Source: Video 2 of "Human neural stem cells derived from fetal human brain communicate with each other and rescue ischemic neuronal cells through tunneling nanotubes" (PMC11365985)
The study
The authors culture non-immortalized human neural stem cells from fetal brain, as neurospheres, as single cells or with neuron-like SH-SY5Y cells. They ask whether the cells communicate through tunneling nanotubes (thin F-actin-containing membrane bridges between distant cells), and whether this matters after oxygen-glucose deprivation.

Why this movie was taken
The text cites Video 2 for phase-contrast imaging of cells migrating from an intact neurosphere on Cultrex-coated glass. This file is instead two-colour fluorescence, so the numbering may not match the text. It best fits the live series begun 3 h after seeding, in which a migrating neurosphere was stained for F-actin (probably green, CellMask Actin) and mitochondria (probably red, MitoTracker CMXRos). The colours are inferred, and a different experiment cannot be excluded. Single panel, widefield, 37 °C. The methods give 5–7 s between images for mitochondrial movies; the interval here is not stated. No clock or scale bar in the frames shown.

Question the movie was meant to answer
What thin structures, if any, are present between the cells, how do they behave over time, and where are the labelled mitochondria?

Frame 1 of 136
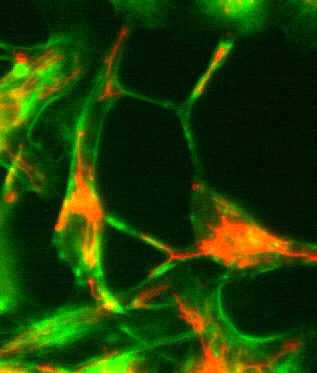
These are human neural stem cells, probably migrating out of a neurosphere onto a matrix-coated surface. Such cells move by extending actin-driven protrusions, gripping the matrix and pulling on it, while mitochondria travel mainly along microtubules to supply ATP and buffer calcium. Neighbours can also become linked by thin F-actin bridges, formed when a protrusion reaches another cell or when touching cells move apart. The experiment asks whether such bridges exist here, how long they last and whether mitochondria enter them.

At the start, the cells are spread, polarized and already linked in a network. Presumed F-actin outlines edges and processes, and lines the concave margin of one cell as a smooth arc, suggesting contractile tension. Presumed mitochondria pack the triangular cell around a mitochondria-poor corner, which phase contrast of the same field shows is a nucleus. This cell sends a thick process away from the network and, on the other side, a mitochondria-filled process that forks: one arm reaches the elongated neighbour, the other a cell below it. A finer, three-way actin strand links the triangular and elongated cells with a third process, which contains mitochondria and ends beside another actin-rich cell, with a mitochondrial-dye speck just past its tip. A second, weaker speck lies in the strand below the junction.

The finer strands are candidate nanotubes, while the fork could be an ordinary branched process. One widefield frame cannot show whether either is open-ended or suspended above the substrate.

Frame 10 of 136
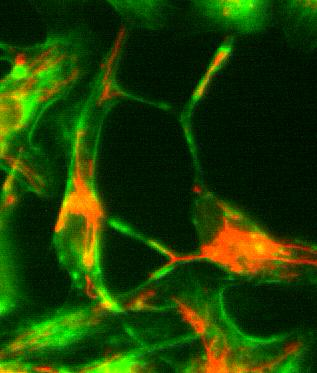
The network is being stretched at its thinnest contact. The side arm from the elongated cell develops a bright, blunt swelling, and the short stretch between it and the three-way junction thins and dims. Phase contrast of the same field shows that the arm still reaches the junction, so the contact is drawn out rather than detached. The junction itself shifts toward the triangular cell, which probably tows it. The forked process also draws its actin-rich tip back slightly from the elongated cell, leaving a short, thin tether.

The triangular cell changes shape on its opposite side. Its thick process begins to flatten and widen, and the margin next to it advances into the cell-free space bordered by the neighbour's actin arc. The mitochondria in that process separate into distinct filaments as it spreads, although transport along microtubules could contribute.

The isolated mitochondrion at the base of the main strand moves slightly inward with the cell corner and does not enter the strand. The weak speck inside the strand shifts in the same direction, so it is probably carried with the strand. No transfer between cells is visible.

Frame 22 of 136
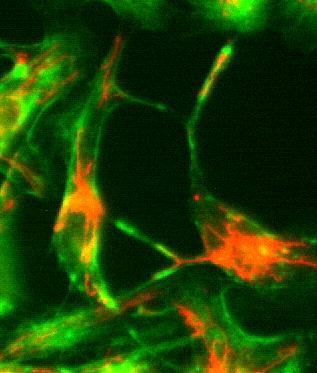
The triangular cell is probably pulling its attachments toward itself while the side arm stretches to keep hold. The three-way junction moves further toward that cell, and the thin part of the side arm between its blunt swelling and the junction lengthens and dims to a faint but continuous actin trace. The kink in the main strand straightens, so the side arm now deflects it less.

The fork retreats as a unit, so its tether to the elongated cell lengthens too. The isolated mitochondrion at the strand's base and the weak speck inside the strand both shift the same way as the junction, as expected if the whole strand is towed rather than mitochondria travelling along it.

The opposite process keeps flattening into a thin sheet, and the triangular cell's margin there advances further into the space beside the neighbour's actin arc. Mitochondrial filaments extend from the dense network over the nucleus beneath the strand, probably along microtubules, though flattening of the cell over the nucleus could help reveal them. They stop short of the strand, and the mitochondria in the third process stay there, so no transfer is visible.

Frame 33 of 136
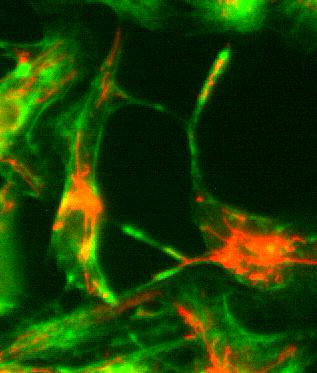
The triangular cell is reshaping from a stretched triangle into a more compact body, still without breaking its thin links. Its strand-facing margin begins to bulge on the side away from the strand, where phase contrast of the same field shows a second nucleus coming into view behind the mitochondrial mass. This could be one binucleate cell or two closely apposed cells.

The side arm remains a faint, continuous actin trace from its blunt swelling to the three-way junction, and its thin part hardly lengthens here. The fork retreats steadily as a unit, consistent with actomyosin contraction or weakening adhesion, while its fine tether to the elongated cell lengthens. The third process starts to shorten late in the interval, and the elongated cell's tip beyond its nucleus also begins to draw in.

Mitochondria partly draw back from the nucleus beneath the strand: the filament along the cell edge is lost from view and the others shorten, reversing part of the earlier extension. The isolated mitochondrion stays at the strand's base, moving slightly inward with the cell margin. None is seen crossing.

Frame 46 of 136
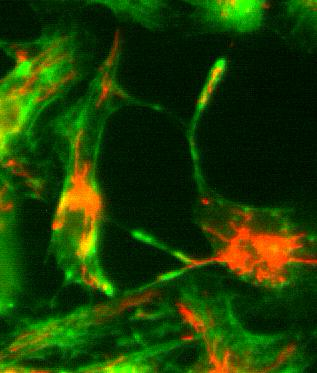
The cells are drawing in their ends while thin tethers stay attached, so links here lengthen from existing contacts. The triangular cell's fork withdraws at least as fast as before, and its actin trace to the elongated cell lengthens and becomes easier to distinguish. It could be a bridge or a retraction fibre on the matrix.

The third process shortens throughout, faster late in the interval, as its actin-rich tip and mitochondria move toward the junction. The mitochondrial-dye speck that had travelled at this tip is left behind early in the interval and then stays in the gap to the neighbouring cell, probably in a retraction fibre. The elongated cell also retracts its tip, leaving fine fibres, probably through actomyosin pulling against weakening adhesions.

The triangular cell's strand-facing margin bulges further over the second nucleus, leaving a mitochondria-poor dome beside the dense mass. The main strand and side arm both hold, and the side arm's thin part lengthens again as the junction moves toward the triangular cell. The isolated mitochondrion moves inward with that cell's margin, so again no transfer is visible.

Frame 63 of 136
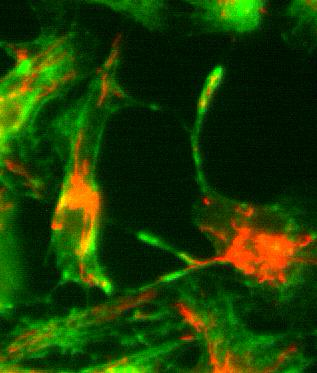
The side arm is still being drawn out rather than failing. Its thin part lengthens by about a quarter between the blunt swelling and the three-way junction, yet its faint actin trace persists at similar strength. In phase contrast of the same field it now bends before meeting the strand, so it is not simply a taut line; it may be slack or held to the substrate at the bend. The main strand holds and hardly bends toward the arm.

The third process keeps shortening, and the mitochondrial-dye speck left beyond its tip makes a quick step in the opposite direction, to the edge of the neighbouring actin-rich cell, then stops. A retraction fibre recoiling toward its remaining anchor, or transport along it, would explain this; entry into that cell is not seen. The fork withdraws more slowly, its faint trace to the elongated cell intact.

The triangular cell extends a curled mitochondrial filament toward its side away from the fork, while the filament in the process there becomes faint late in the interval, by withdrawal or a focus change. The isolated mitochondrion stays at the main strand's base. The weak speck inside the strand moves only a little, alongside the junction, not from one cell to the other.

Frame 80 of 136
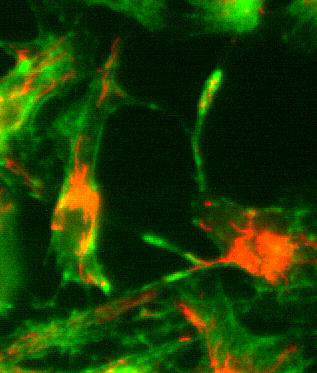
The triangular cell is remodelling the corner that anchors the main strand. The actin arc that flared from strand to margin fades, and the cell edge beneath sinks inward and becomes patchy, leaving the strand's lower end dim. This probably reflects local retraction and actin turnover; the dimness alone does not prove detachment. The fork keeps withdrawing slowly as a unit, and the partner process shortens a little. A faint trace from its tip toward the outlying mitochondrial-dye speck favours a retraction fibre.

The triangular cell's mitochondria also compact around its centre: peripheral tubules draw in, while the filament near the fork-side margin loses its inner stretch late in the interval, leaving a short outer piece. Fission could do this, as could withdrawal or part of the filament leaving focus. The isolated mitochondrion shifts slightly inward with the margin. A weak speck in the strand stays nearly put, so mitochondrial material may sit there without visible transfer. The side arm's faint trace persists.

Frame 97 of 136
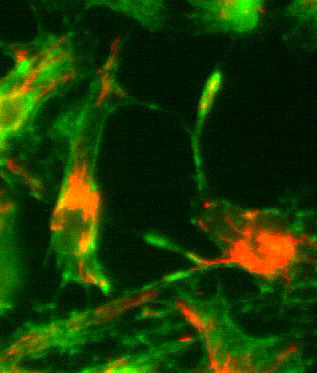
The thin links have almost stopped changing while both connected cells reorganize their mitochondria. The side arm's faint actin trace is about as strong as before and still runs from the blunt swelling to the three-way junction, where the kink barely moves. The main strand also persists, although its end at the triangular cell stays dim, and the fork and third process shorten only slightly. Pulling and adhesion are therefore probably approaching balance.

The triangular cell continues to gather its mitochondria into a more compact mass, leaving a short tubule trailing outside it, probably through retraction of the cell and inward transport on microtubules. A thin filament over the nucleus beneath the strand fades and then reappears, as expected for movement through focus. The separate short piece near the fork-side margin stays apart, so fission remains possible but unproved.

The elongated cell's filament leading toward the side arm becomes faint and blurred, and the weak speck in the main strand dims as well, so a small focus change probably contributes. The isolated mitochondrion looks rounder but stays at the strand's base, and none is seen crossing.

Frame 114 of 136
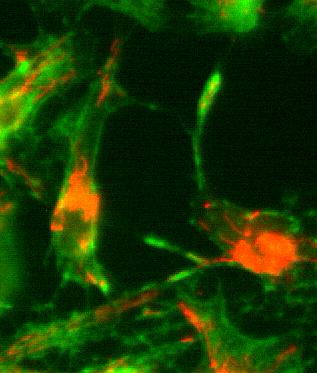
The links between the cells are now holding almost still, while the mitochondria inside the cells keep rearranging. The fork and the third process keep nearly the same length, so pulling and adhesion are probably close to balance. The main strand persists with its dim end at the triangular cell. The side arm's faint trace and the kink where it joins stay essentially unchanged.

In the triangular cell, the cleft in the dense mitochondrial mass narrows and the tubule trailing outside it disappears from view, continuing the inward gathering. Mitochondrial signal in the fork's stem also thins while its actin outline remains, suggesting withdrawal toward the cell body, although defocus could contribute. In the elongated cell, a thin, looped tubule becomes visible between the dense mass and the side-arm end, while the filament leading to its opposite tip looks shorter. Transport along microtubules could do both, but the blurred filament beside the loop and the further dimming of the weak strand speck point to a focus shift as well.

The isolated mitochondrion stays at the strand's base, and no transfer is visible.

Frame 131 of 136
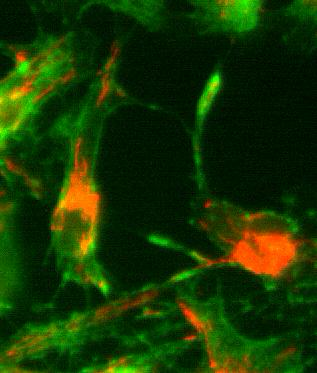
The cells keep their thin links in place while mitochondria continue to shift within each cell. The side arm's actin trace still runs from the elongated cell to the three-way junction with unchanged strength. The main strand holds, and the fork and the third process keep the same length, so any remaining pull is balanced by adhesion.

In the elongated cell, a straight filament again points toward the side-arm end, in the place where one ran before it blurred. Because the weak speck in the main strand and a small signal near the side arm's base also sharpen, return to focus explains this at least as well as new extension along microtubules. The signal near the side arm's base does not enter the thin part. In the triangular cell, the dense mass flattens along the edge facing the second nucleus, and tubules over the nucleus beneath the strand become shorter or fainter, by inward movement or defocus.

The isolated mitochondrion stays at the strand's base. The speck in the strand lies where it was before it dimmed, so mitochondrial material probably sits there without travelling, and transfer remains unseen.

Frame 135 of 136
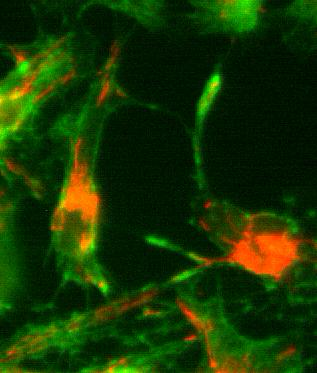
The thin links hold to the end of the interval, while the triangular cell keeps reshaping its mitochondrial network. In that cell, the thick tubule along the margin facing the strand shortens. A new connection then appears quickly, running from the dense mass up to that margin in the groove between the two nuclei that phase contrast of the same field shows. A tubule could have been pulled along microtubules or swung into line, or an existing one could have moved into focus. Fine tubules over the nucleus beneath the strand also become clearer, so their recent fading was probably partly defocus.

The fork's tip does not move measurably, so its retraction has paused. The side arm and main strand persist.

The isolated mitochondrion and the strand speck stay where they were, and the signal at the side arm's base does not enter the thin part. The intervals described so far therefore support durable actin-containing links, but not mitochondrial transfer or open-ended nanotubes.

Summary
These neural stem cells probably hold their shape by actomyosin tension between adhesions, and cell reshaping and transport rearrange mitochondria inside them. No clock is shown; at the published 5–7 s interval, the 135 frames that contain an image (frame 136 is blank) would last about 11–16 min.

At frame 1, an actin-containing side arm joins the elongated cell to a three-way junction. From there a main strand runs to the triangular cell, and a mitochondria-containing process runs the other way, ending beside another actin-rich cell. From frame 1 to 63 the triangular cell tows the junction and the fork toward itself; the thin part of the side arm more than triples in length, dimming mostly by frame 22, then changes little. Phase contrast of the same field shows it continuous throughout. The fork retracts mostly by frame 63, slowly to about frame 97, and then stops. The process beyond the junction shortens mainly from about frame 30 to 63. The triangular cell's opposite process flattens into a sheet (frames 1–22), a second nucleus bulges out of its strand-facing side (frames 22–63), and its mitochondria compact, especially from frame 63 to 114. Both links persist to frame 135.

No cell body is visible on the process beyond the junction. It and the main strand could be one branched, retracting process of the triangular cell, once attached near the actin-rich neighbour.

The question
The movie answers this partly. Thin actin-containing links are present and persist while their ends move. The side arm is the best candidate for an intercellular bridge. The fork also keeps a faint continuous tether to the elongated cell. The main strand may not join two cells at all, and the traces beyond the fork and process tips could be retraction fibres.

Mitochondria crowd the cell bodies and enter thicker processes. One stays near the main strand's base throughout. A weak speck lies inside the strand from the start, moves with the junction to about frame 54, then stays put, dimming around frames 97–122, probably with focus. A speck left beyond the process tip steps outward to the edge of the neighbouring cell at frames 48–51. Nothing visibly enters another cell. In other work, nanotubes hover above the substrate and have open ends (PMC13237313), and mitochondrial puncta were filmed crossing them between SH-SY5Y cells (PMC6341166). Widefield and phase images show neither open ends nor suspension, so nanotubes are neither established nor excluded.

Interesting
1. The side arm thins into a blunt swelling plus a faint tether (frames 1–22) and stretches without breaking. Lengthening of an existing contact resembles the cell-dislodgement route described for nanotubes (PMC13237313), but a retraction fibre would look similar. Later the tether bends, so it may be slack or anchored. A membrane dye with z-stacks, followed by laser cutting, would test composition, suspension and tension.

2. The process beyond the junction shortens and thickens with its mitochondria still inside (mainly frames 30–63), while the speck beyond its tip moves the opposite way. This resembles a retraction bulb leaving a fibre behind. I am moderately confident. Sparse cytosolic labelling would identify the owner of the process and fibre, photobleaching would test continuity, and myosin inhibition would test the driving force.

3. The triangular cell compacts its mitochondria beside two nuclei while one mitochondrion remains near the strand's base. It could be one binucleate cell or two apposed cells. The compaction could reflect rear retraction during migration toward the opposite process, or imaging stress; the mechanism is speculative. A membrane label, microtubule imaging, motor inhibition, a membrane-potential dye and lower light doses would help separate these possibilities.

